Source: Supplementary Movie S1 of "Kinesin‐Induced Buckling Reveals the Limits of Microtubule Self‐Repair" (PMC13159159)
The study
The authors combine assays with purified microtubules and kinesin-1 motors, computer simulations and cell imaging to ask how microtubules cope with mechanical deformation, and whether replacing lost tubulin from solution keeps them intact.

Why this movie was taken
It is the live-cell reference for the later purified-component assays. PtK2 cells (male potoroo kidney epithelium) carry eGFP-tagged tubulin, so all microtubules are fluorescent; the green signal is displayed in magenta on black. No drug or other treatment is described. Imaging was by confocal microscopy with a 63x oil objective at 37 °C and 5% CO2. Cells were recorded for up to 5 min; the general imaging methods give 600 ms between frames, and playback is 10 fps. The file is a compilation with text headings: it opens on a wide view (scale bar 20 µm) and ends on a small close-up (scale bar 2 µm). Printed clocks, in seconds, appear to belong to individual clips, so they should not be read as one continuous time course.

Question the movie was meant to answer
What shapes do individual microtubules take in a living cell, and how, if at all, do these change over seconds to minutes?

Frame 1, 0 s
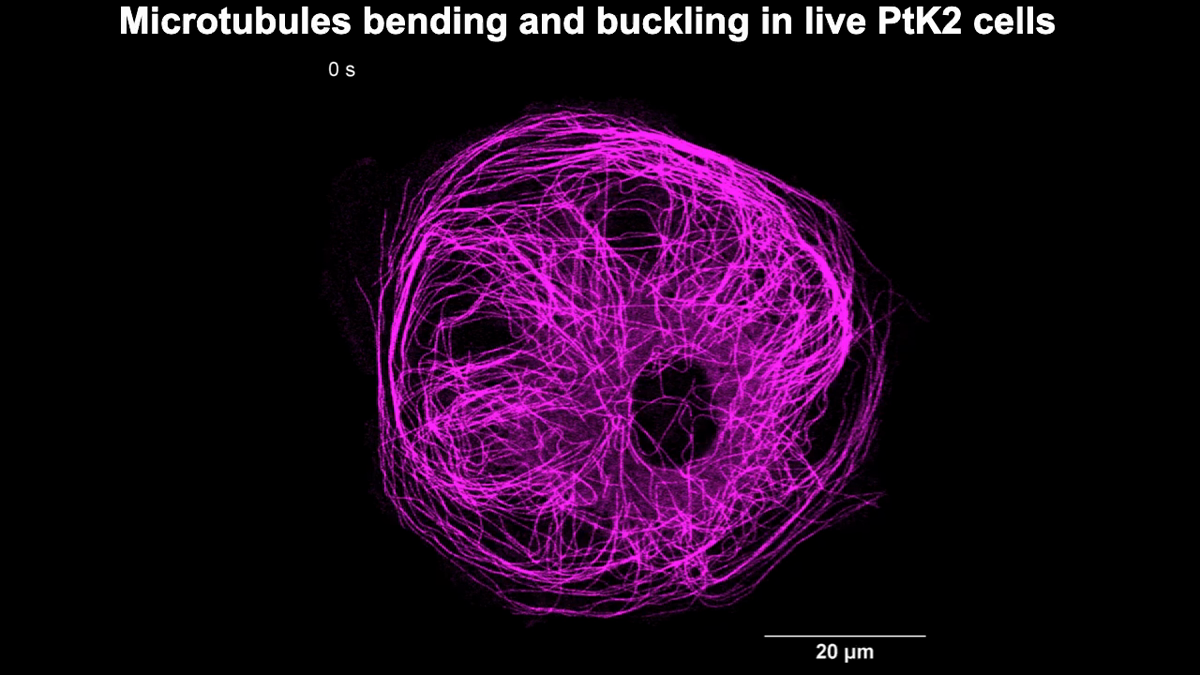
This PtK2 epithelial cell is in interphase, its microtubules forming a dense, intact network with much of it already bent. Each microtubule is a hollow polymer of αβ-tubulin that grows and shrinks mainly at its plus end, carries kinesin and dynein traffic, and exchanges subunits with a soluble pool. eGFP-tubulin reports both, as sharp filaments and as haze in the central cytoplasm. Filaments converge beside a round, haze-free area about 10 µm wide, probably the centrosome next to the nucleus; the few filaments crossing that area likely pass over or under it.

Toward the margin, microtubules turn and run along the cell edge in curved bundles. A few separate ends reach outward, while faint speckle beyond them suggests a thin lamella containing soluble tubulin but few polymers. Deeper inside, many microtubules arc, wave or loop within a few micrometres. Purified microtubules stay nearly straight over such distances, with persistence lengths around millimetres, so heat alone is unlikely to bend them this way. Motors, actin flow or growth against obstacles could push them, with crosslinks and surrounding cytoplasm holding the curves.

One frame cannot separate active buckling from older, fixed curvature. The recording will test whether these shapes change over seconds to minutes, and whether bent filaments straighten, persist or break.

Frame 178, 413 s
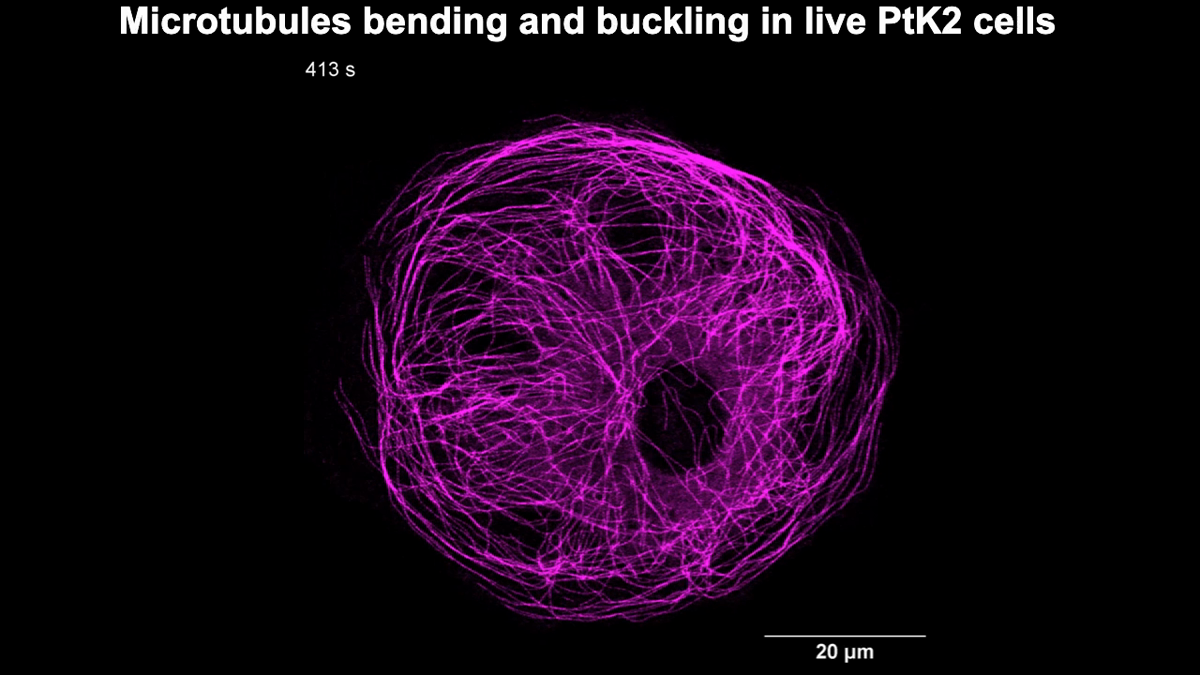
Over about seven minutes the cell keeps its microtubule architecture while rearranging the filaments within it. The aster-like focus beside the presumed nucleus and the curved marginal arrays persist. Above or below the nucleus, though, the early crisscross gives way to more sinuous filaments. A similar tight hairpin appears there from about 203 to 343 s, suggesting that a sharp bend can last minutes without obvious breakage, although its identity as one filament is not certain. Single filaments also enter the sparse interior areas, while the thick marginal bundle nearest the focus-side edge loosens into separate strands.

Not all of this change is gradual. Between 343 and 350 s the whole network shifts at once, by as much as it otherwise changes in at least 100 s, so the focal plane moved or recording paused there. Filaments cannot be followed across that step.

Within the continuous stretches, plus-end growth and shrinkage replace polymers, while forces move and bend those that remain. Interphase microtubules in related cells turn over in minutes, so replacement probably contributes much. Motors, actin flow or compressed growing ends could supply the forces. The network is therefore not fixed, but active buckling still needs a single filament followed closely.

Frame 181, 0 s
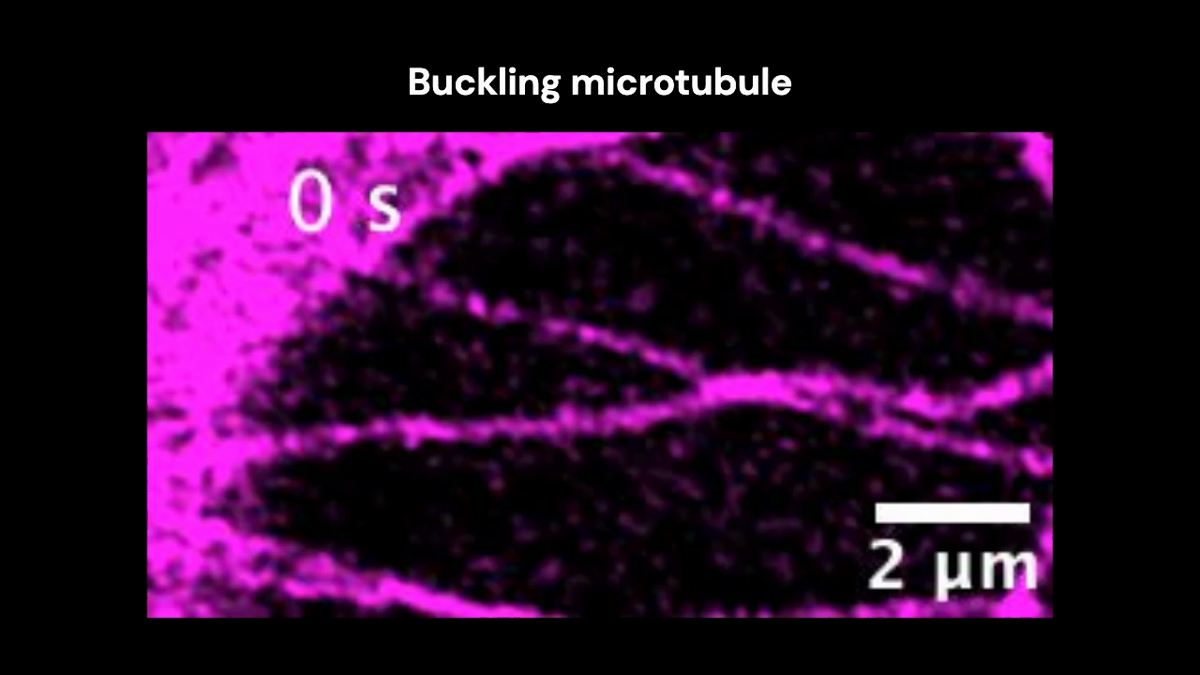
This new clip restarts the clock, so the change from the whole cell is one of scale, not of time. A few microtubules, or thin bundles, now cross a polymer-poor pocket of cytoplasm beside a tubulin-rich region too saturated to resolve. They are only gently curved at the start. Two converge, share a path for about 1 µm and separate again; beyond that contact, one dips and rises in a shallow wave a few micrometres long.

The contact could be a simple crossing within the optical section or a lateral link by microtubule-associated proteins. A link would matter mechanically: held at points along its length, a compressed microtubule buckles into short waves instead of one long arc. In other cells, the surrounding elastic cytoskeleton similarly gives waves of about 3 µm. The uneven signal along the filaments is probably noise and patchy labelling, not breaks. Despite the heading, no buckling has been shown yet; the sparse surroundings should allow single filaments to be followed.

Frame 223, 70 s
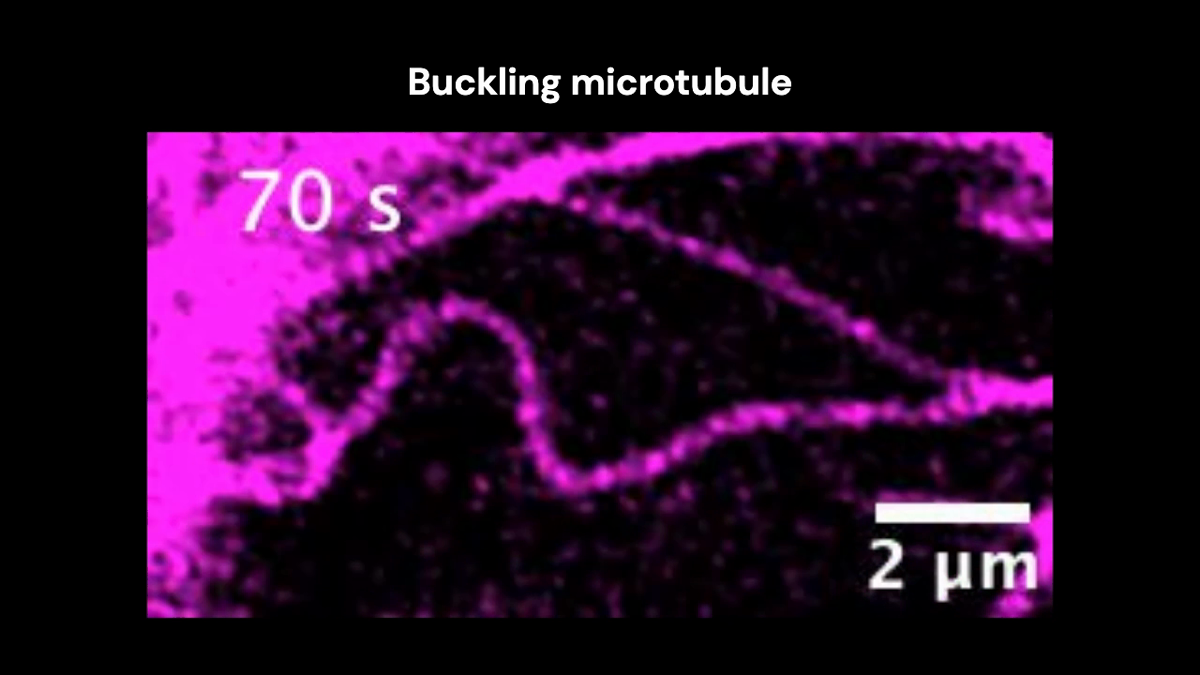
This microtubule, or thin bundle, is now actively buckling. From a nearly straight path it forms an S-shaped wave within 10 s, and by 30 s a narrow crest stands about 2.7 µm above the trough. The crest then sinks to about 2 µm and leans over by 50 s, rises again at 60 s with both limbs steep, and partly relaxes by 70 s, with no visible break.

The extra contour in this stretch follows the same course: about 3 µm enters by 30 s, 1 µm leaves by 50 s and nearly 2 µm returns by 60 s. Because tubulin adds only at ends, and this slack goes both ways, most of it was probably fed and withdrawn by sliding. Rates of 0.1–0.2 µm/s suit motors working under load or crosslinked, or cytoplasmic flow; a plus end growing against an obstacle could push slack in but not take it out. Drag and anchorage probably keep the wave short.

The crest sweeps across a neighbouring filament without obvious hindrance at 20 s. By 30 s only a remnant of that neighbour's near part is left, and its far branch is gone by 40 s, consistent with end-to-end depolymerization, although loss from focus is possible. The earlier contact was therefore probably a crossing rather than a lasting link.

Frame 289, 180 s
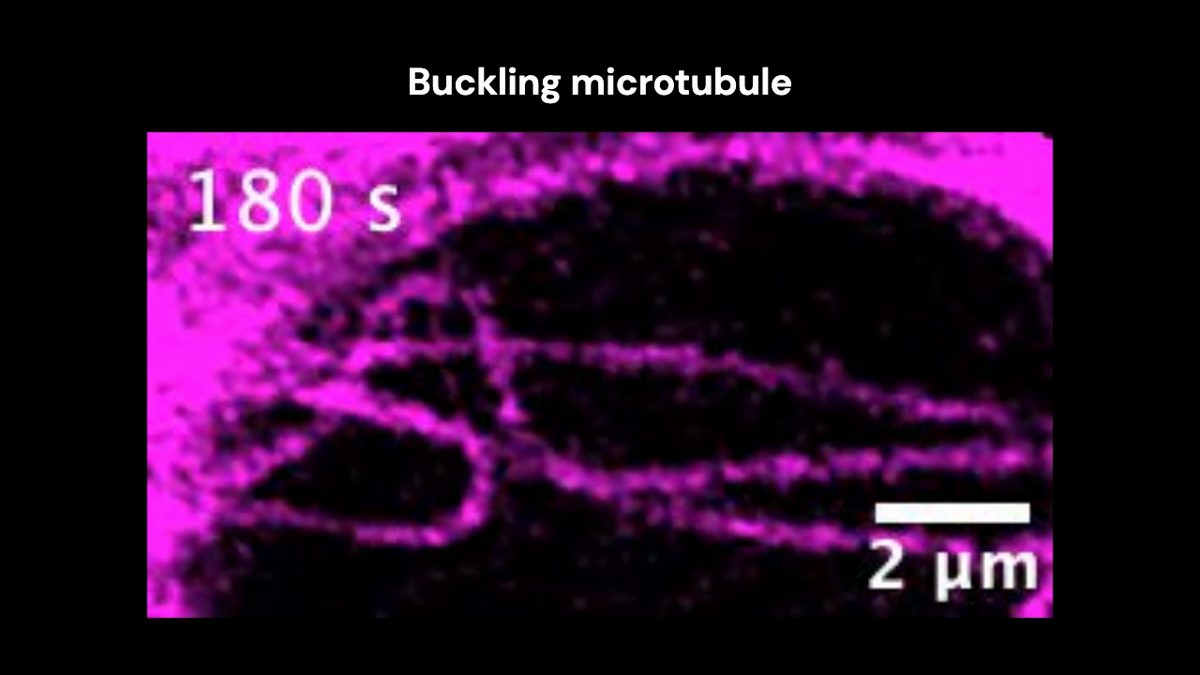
The buckled microtubule holds its arch for about 90 s more while other filaments bend and turn over around it. Its crest is squared at 90 s, drawn up to a peak about 3 µm high that meets the upper bundle at 110 s, rounded again by 120 s and flattened at 150 s, so forces are still reshaping it. Small curls at its base at 70–80 s precede a ring about 2 µm across, which stands beside the base by 100 s. The ring is probably slack or a growing microtubule being coiled by motors or flow, although a crossing of two filaments could look similar. It tightens slightly at 140 s, enlarges by 160 s and opens into a hairpin by 180 s, so this extreme bend is at least partly reversible.

Beyond the trough, the arm resolves into two strands from 100 s, either a splitting bundle or a newly arrived neighbour. The straighter filament above is lost by 130 s; one with a free end lies lower at 140 s and reaches the arch by 150 s. This fits shrinkage followed by rescue or a new filament's growth at 0.2 µm/s or more, though sliding could help.

At 180 s the arch's crest is faint and patchy. Depolymerization, breakage and loss from focus all remain possible.

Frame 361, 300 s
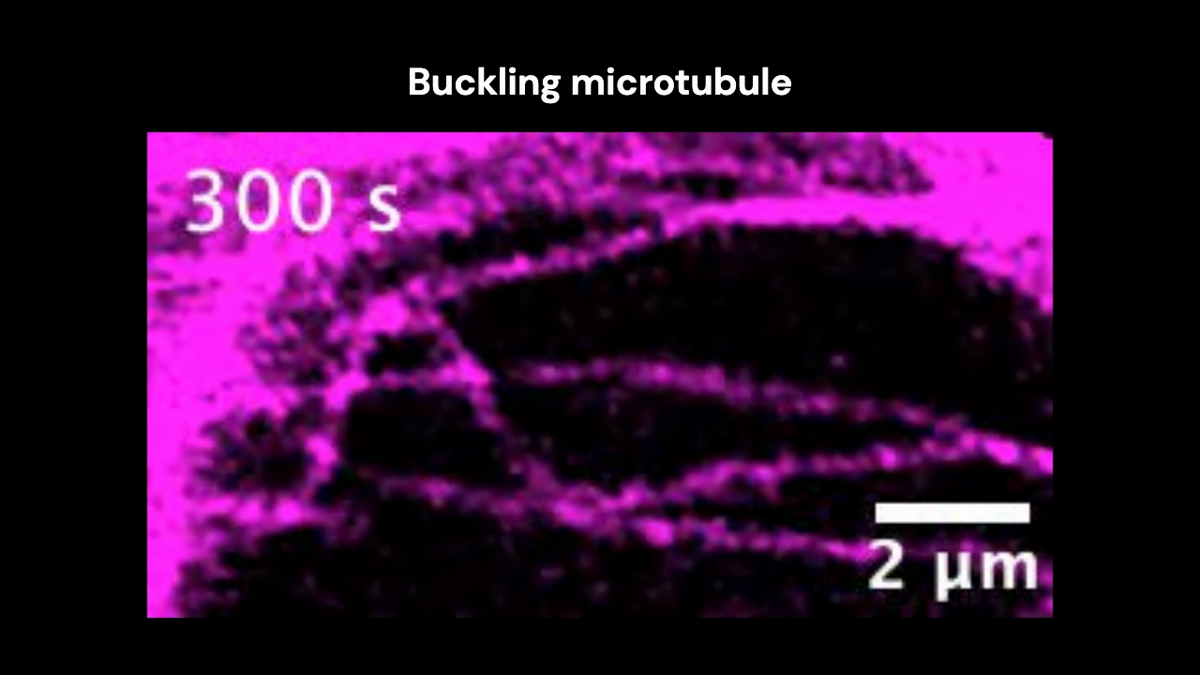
This microtubule, or thin bundle, partly unbuckles and buckles again at the same site, so its arch is a reversible state under changing force. The full crest at 200 s makes loss from focus the likelier explanation for its faintness at 180 s, rather than breakage. The arch, over 3 µm tall at 200 s, collapses to about 2 µm within 10 s and 1.3 µm by 220 s, lies low along the straighter filament until 250 s, then exceeds 2.5 µm again by 260 s and persists to 300 s.

Slack probably slid out and back in as compression eased and returned, although tilting out of the focal plane could contribute. The crossing filament barely bends, so the force probably acts on the arched microtubule's own motors or anchors rather than through bulk flow. Regrowth at one site suggests lasting anchorage; lattice softening is possible but untested.

The neighbouring hairpin becomes a hook with an apparent free end at 200 s, its end stands upright against the arch at 210 s, and from 220 s only a low, fairly straight strand leads from the base. The hook therefore probably uncurled once its end was free, although depolymerization and replacement would look similar. By 280 s a strand joins the arch's base to the trough, probably by new growth.

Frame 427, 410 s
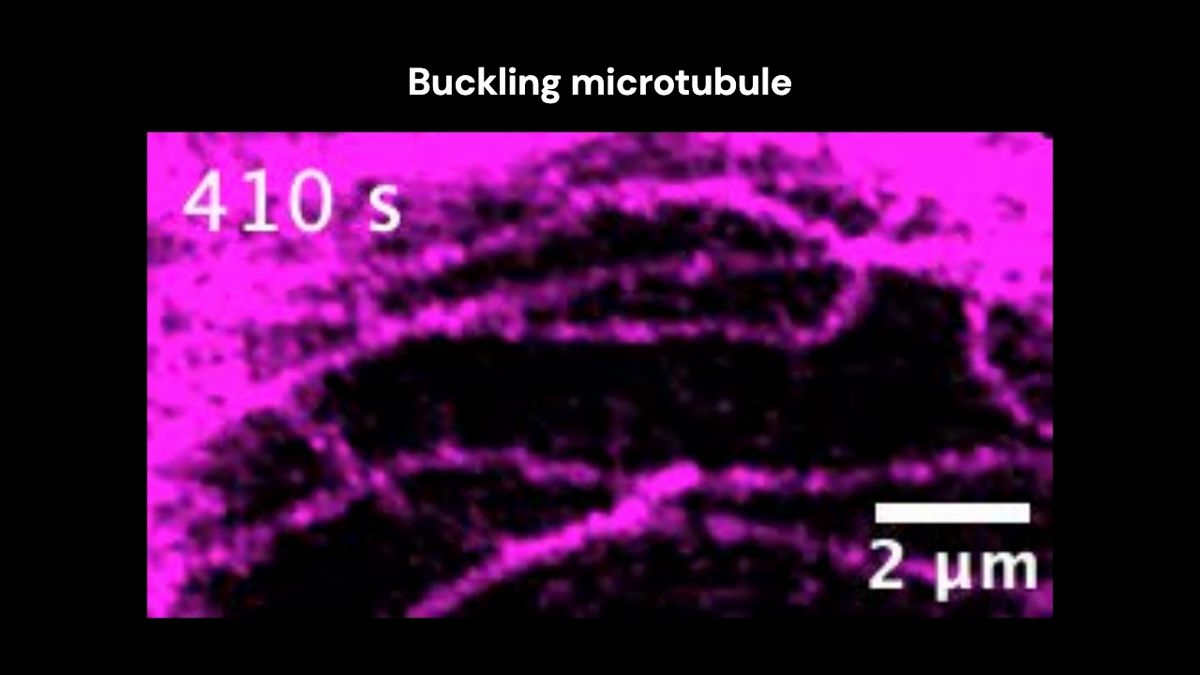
This buckled microtubule, or thin bundle, relaxes almost to straight without a visible break, but not in one smooth decline. The arch falls from over 2.5 µm at 300 s to about 1 µm at 350 s, springs up again to a narrow crest about 1.7 µm high at 360 s, sinks back to about 1 µm at 370 s and leaves only a shallow wave at 390–410 s. Compression therefore returned briefly before it eased. Elastic recoil alone would be faster, so drag, crosslinks or slowly yielding motors probably control how its slack slides out. Tilting out of focus could still hide some bend.

Some slack first passes along the filament: as the crest drops at 320 s, its descending limb runs into a V about 1 µm deep at the trough, which is gone by 330 s while a straighter strand spans it. The strand below the arch is bent by 370–390 s. The former crossing filament has disappeared or been carried upward by 320 s; displacement would weaken my earlier argument against local flow. The filament along the pocket's upper border kinks at 330 s, smooths, then hooks sharply by 390–410 s, suggesting localized, changing forces. The bright, straight rod present at 410 s is probably a bundle moved or newly brought into focus.

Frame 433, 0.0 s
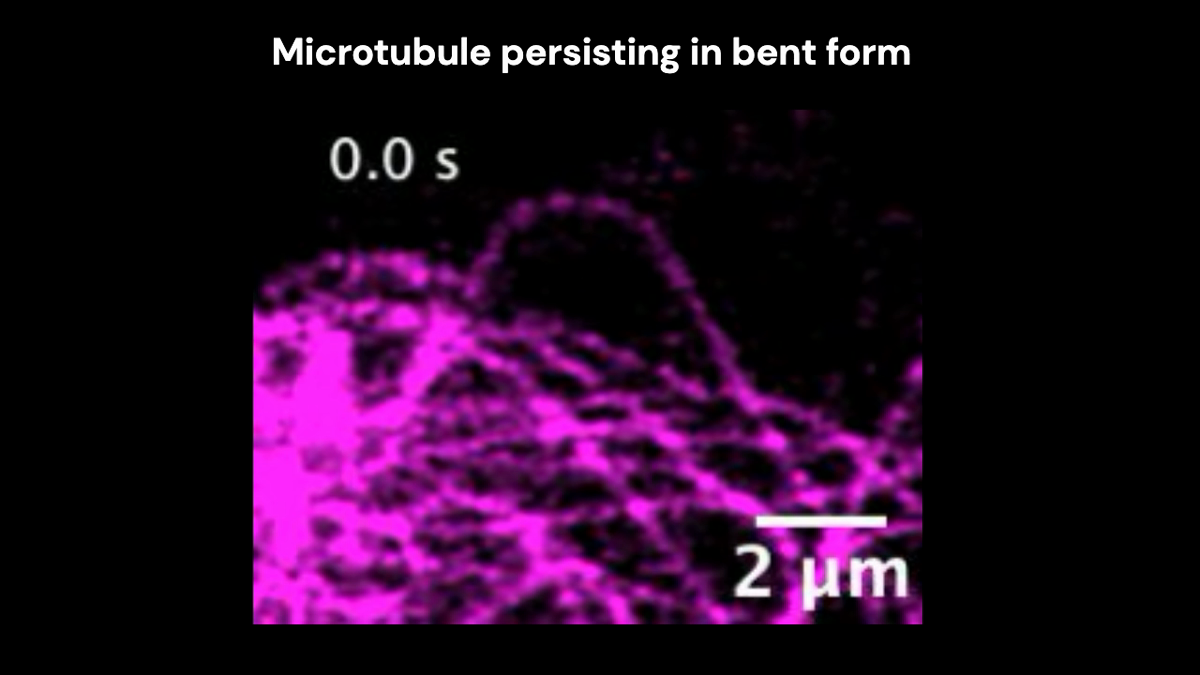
This new clip restarts the clock, so the arch here is a different microtubule, already bent when recording begins. It leaves the edge of a dense microtubule meshwork, rises about 2 µm into nearly polymer-free cytoplasm and rejoins the mesh about 4 µm away. Its thin, dim, even signal fits a single filament better than a bundle.

Both feet merge with the mesh, where crosslinks, motors or crowding could anchor them and hold extra length between them. Curvature is strongest at the crest and near shoulder, while the far limb is almost straight, so the bending stress is uneven. At a radius near 1 µm, a 25-nm-wide tube would be stretched on its outer side and compressed on its inner side by roughly 1%. No break is visible.

Without anchorage, an elastic filament should straighten within seconds. Unlabelled actin or intermediate filaments might also support the arch, and tubulin loss or replacement in the lattice could relax its stress. One frame cannot yet show persistence.

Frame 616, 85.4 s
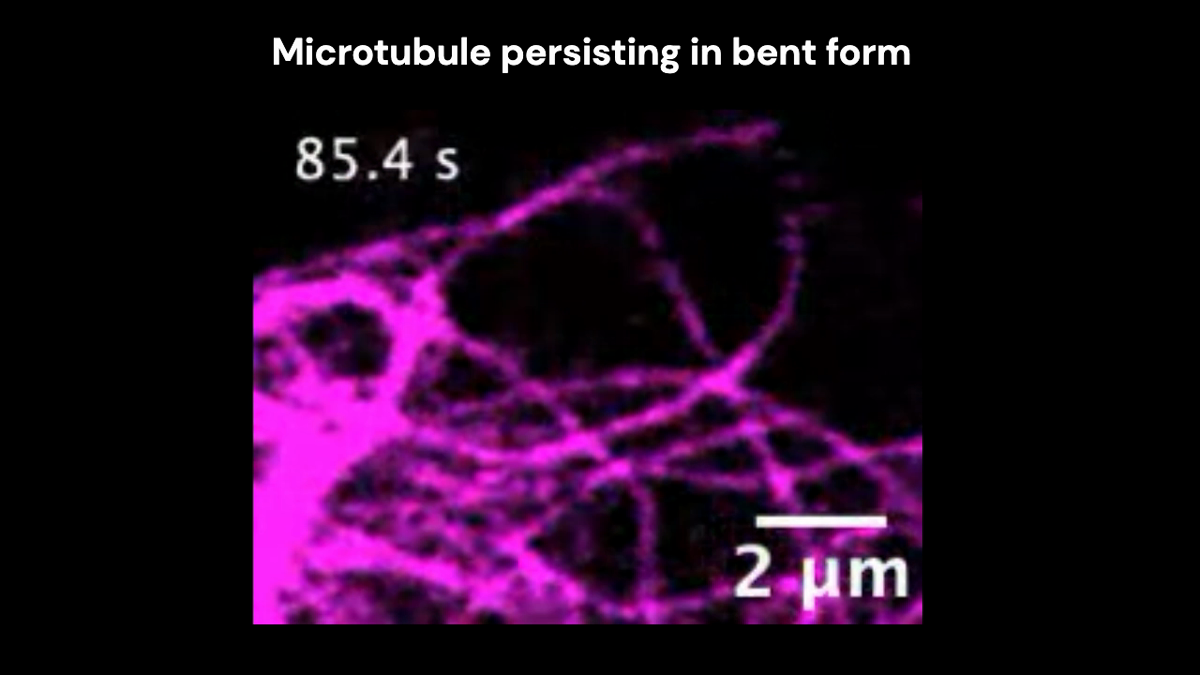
This microtubule stays bent for the full 85 s, about 2 µm above the mesh and with no visible break, so something continues to hold it. A free elastic filament should have straightened, whereas this far foot hardly moves. The near foot shifts by under 1 µm, the near limb flattens, and the crest sharpens at 43 s before rounding again. Small forces therefore still act on a fairly stable arch, probably through anchors in the mesh. A softened or repaired lattice could also help, but the tubulin signal cannot show it.

Around the arch, the array turns over quickly. At the far foot a filament pokes out by just under 1 µm at 49–53 s, is gone by 55 s and re-emerges from 59 s, like a plus end shrinking and then growing again. A second microtubule passes the arch's crest along its near limb from about 65 s, and the crest is pulled angular while the two run together. By 85 s each has advanced about 2 µm past the arch, at roughly 0.1–0.15 µm/s, typical of plus-end growth in cells. The companion follows the arch, then leaves it nearly straight, perhaps after temporary bundling; branching is less likely, as the shared stretch reaches back to the mesh.

